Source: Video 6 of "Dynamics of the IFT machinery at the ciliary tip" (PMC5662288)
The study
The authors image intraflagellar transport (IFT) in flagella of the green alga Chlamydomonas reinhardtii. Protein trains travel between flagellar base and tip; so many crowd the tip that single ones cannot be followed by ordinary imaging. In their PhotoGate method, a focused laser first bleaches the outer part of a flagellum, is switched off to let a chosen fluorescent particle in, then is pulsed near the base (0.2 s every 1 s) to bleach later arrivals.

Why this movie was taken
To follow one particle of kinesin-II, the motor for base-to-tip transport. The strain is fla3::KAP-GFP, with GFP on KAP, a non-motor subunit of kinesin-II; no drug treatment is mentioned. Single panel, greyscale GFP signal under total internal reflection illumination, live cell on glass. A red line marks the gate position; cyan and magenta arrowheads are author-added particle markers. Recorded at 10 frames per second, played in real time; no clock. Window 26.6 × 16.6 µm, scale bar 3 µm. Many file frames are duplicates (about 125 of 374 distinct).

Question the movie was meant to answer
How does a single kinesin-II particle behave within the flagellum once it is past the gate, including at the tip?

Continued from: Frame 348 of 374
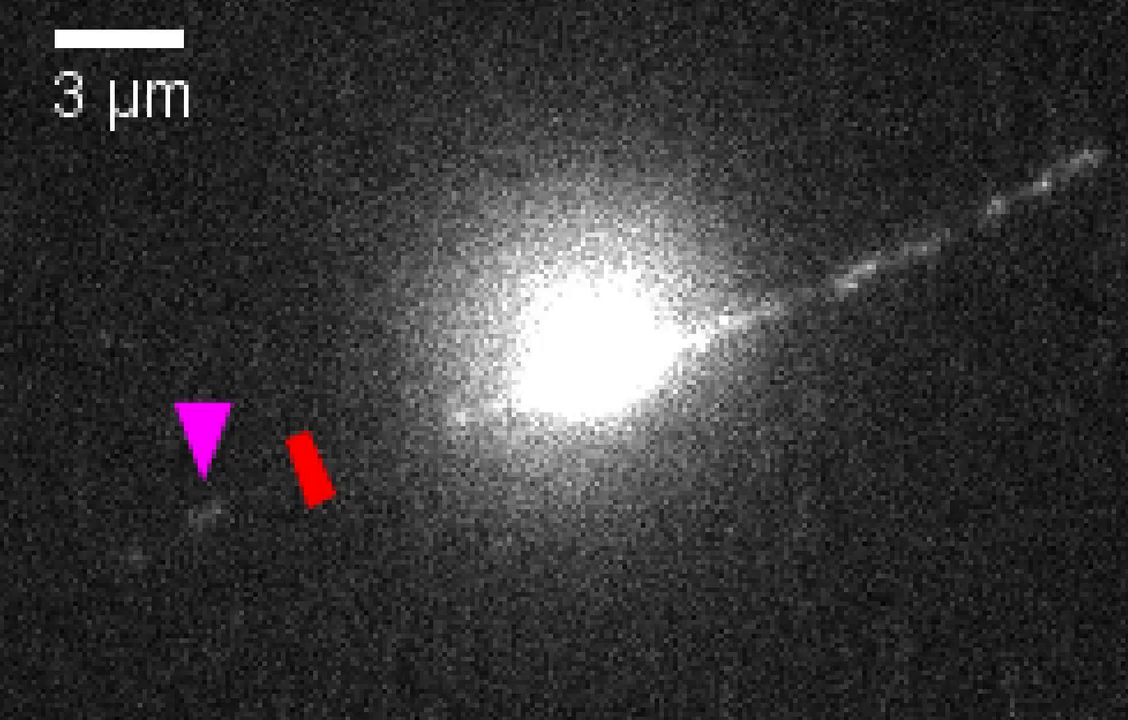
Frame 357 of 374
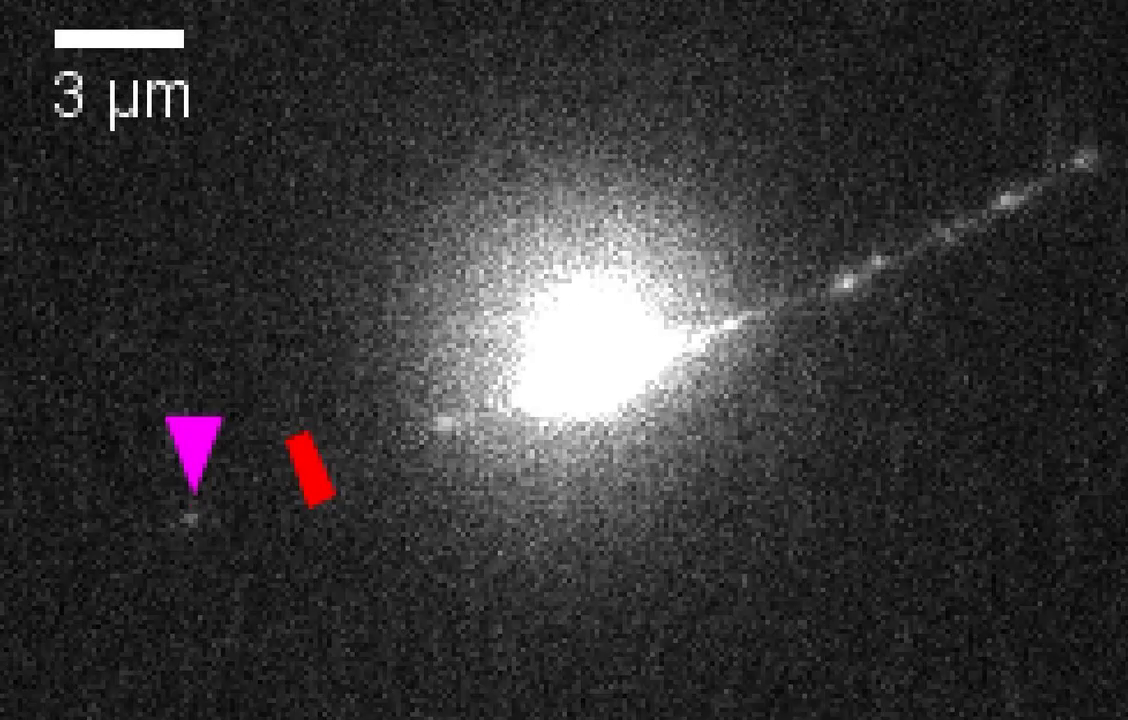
The marked kinesin-II reverses again behind the tip, about 6.3 s after it first stopped there, so the baseward step in my last note was not the start of a steady return. Its KAP-GFP signal shifts about 0.8 µm tipward within 0.1 s, roughly four times kinesin-II's usual walking speed. It then barely moves for 0.1 s and comes back about 0.4 µm toward the base, ending as a small, dim dot about 3 µm from the gate. Neither motor explains that sequence well, so diffusion remains the best reading, perhaps with brief rebinding at the pause.

The weak patch at the tip is still there after the marked signal has jumped toward it, then fades over the next 0.1–0.2 s. Persisting at one place while the marked spot moves 0.8 µm supports a separate group held at the tip; its later loss could be bleaching, release or a shift out of the illuminated layer.

Near the cell body, the KAP-GFP spot that survived the last pulse advances about 0.4 µm in 0.3 s, slowly and then faster, as if an anterograde train were starting to move. It is still more than 3 µm short of the gate.

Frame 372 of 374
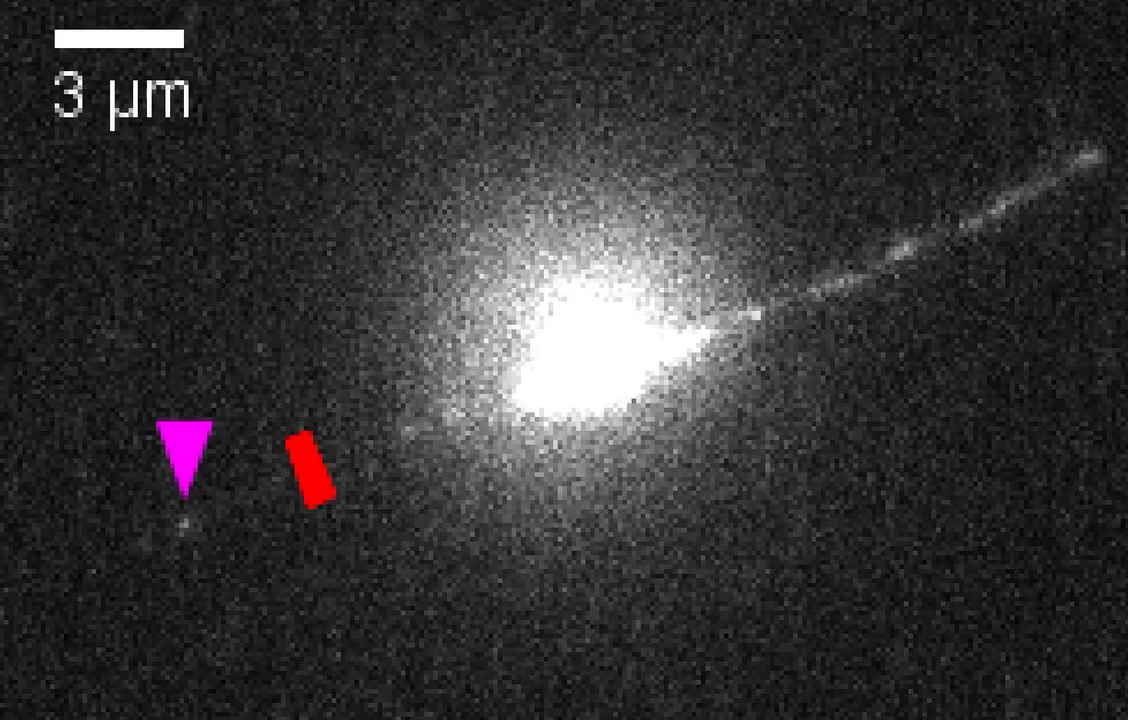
The marked kinesin-II is still wandering behind the tip as the movie nears its end, about 6.8 s after it first stopped there, and it has made no net headway toward the cell body. Its KAP-GFP signal holds position for about 0.1 s, stretches into a faint streak about 1 µm long centred some 0.4 µm closer to the base, then returns tipward to a compact dot about 3 µm beyond the gate. Dynein should have kept carrying it baseward, so diffusion with brief rebinding remains the best reading.

A faint patch appears about 1.1 µm tipward of the dot, after a tail stretching that way. It fits the separate group seen near the tip just before, but on its own it is too weak to count as a second particle.

Near the cell body, the KAP-GFP spot dims without a visible gate pulse, so neither its advance nor its link to the weak patch now about 2.5 µm short of the gate is secure. Up to this point, the movie shows directed arrival, prolonged holding and irregular departure, but no completed return.

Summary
Kinesin-II walks along the axoneme, carrying IFT trains to the flagellar tip. There it must let go and return before it can be used again.

From about 1.3 to 5.4 s, the authors' marked KAP-GFP particle ran about 6 µm tipward through the photobleached flagellum at about 1.5 µm/s without sustained reversal, most likely on an anterograde train. It stopped near the expected tip at about 5.6 s, as the first of seven roughly one-per-second gate pulses darkened the kinesin-II behind it.

The particle held still for about 1 s, then loosened at 6.6–6.9 s into two weak spots. Until about 10 s, its signal alternated between a compact spot and short streaks within about 1 µm of the tip, as if motors were repeatedly detaching and rebinding. Between 9.9 and 10.3 s the main signal moved 1.1 µm baseward, then wandered back and forth until the end at about 12.4 s, still about 3 µm outside the gate.

Meanwhile, KAP-GFP kept re-entering at the base, and the intact flagellum continued anterograde transport.

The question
The movie answers partly. Past its gate position, kinesin-II first moves in one direction, as on a train (frames 39–162), then arrests at the probable tip (168–192), where its position varies by less than 0.25 µm. It later loosens (198–207) and leaves its stopping point only after several seconds (about 300–309).

Repeated reversals and jumps too fast for dynein (300–372) favour diffusion over a retrograde train. However, the particle never returns past the gate, no train is labelled for comparison, and the dim signal may contain several groups. The time of release is therefore uncertain: about 1 s after arrest by first loosening, nearly 5 s by clear departure.

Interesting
1. Kinesin-II motors may leave the tip at different times. Two spots appear at frame 207. After the main signal has left, a weak patch shows near the original stopping point at frames 300 and 312 and in three successive usable images at 342–351, clearly above background. Confidence is moderate that separate groups exist, but low that all came from the marked particle. Faint KAP-GFP reached the tip region at about 3.4 s, and a faint spot merged with the marked particle at about 4.2 s, so earlier arrivals could have contributed. Counting bleaching steps and two-colour KAP labelling would test this.

2. Departing kinesin-II stays near the tip. Over its last 2.4 s it remains within a 1.4 µm stretch, and its spread stops growing after about 0.2 s. Motors diffusing freely at the roughly 2 µm²/s reported (PMC7652414) would seldom stay so confined, which suggests rebinding or loose tethering. Confidence is low to moderate, because this is one dim track and the brightest of several groups may change. Faster imaging of many particles, comparing displacement over time in the outer and middle flagellum, would help.

3. The marked kinesin-II walks at about 1.5 µm/s, although some particles in the same cell approach 2 µm/s, and trains elsewhere average about 2.1 µm/s (PMC7652414). Motor number, cargo load or pauses could slow it. Confidence is moderate in the speed and low in the cause. Many tracks with a labelled IFT protein and known temperature would test this.

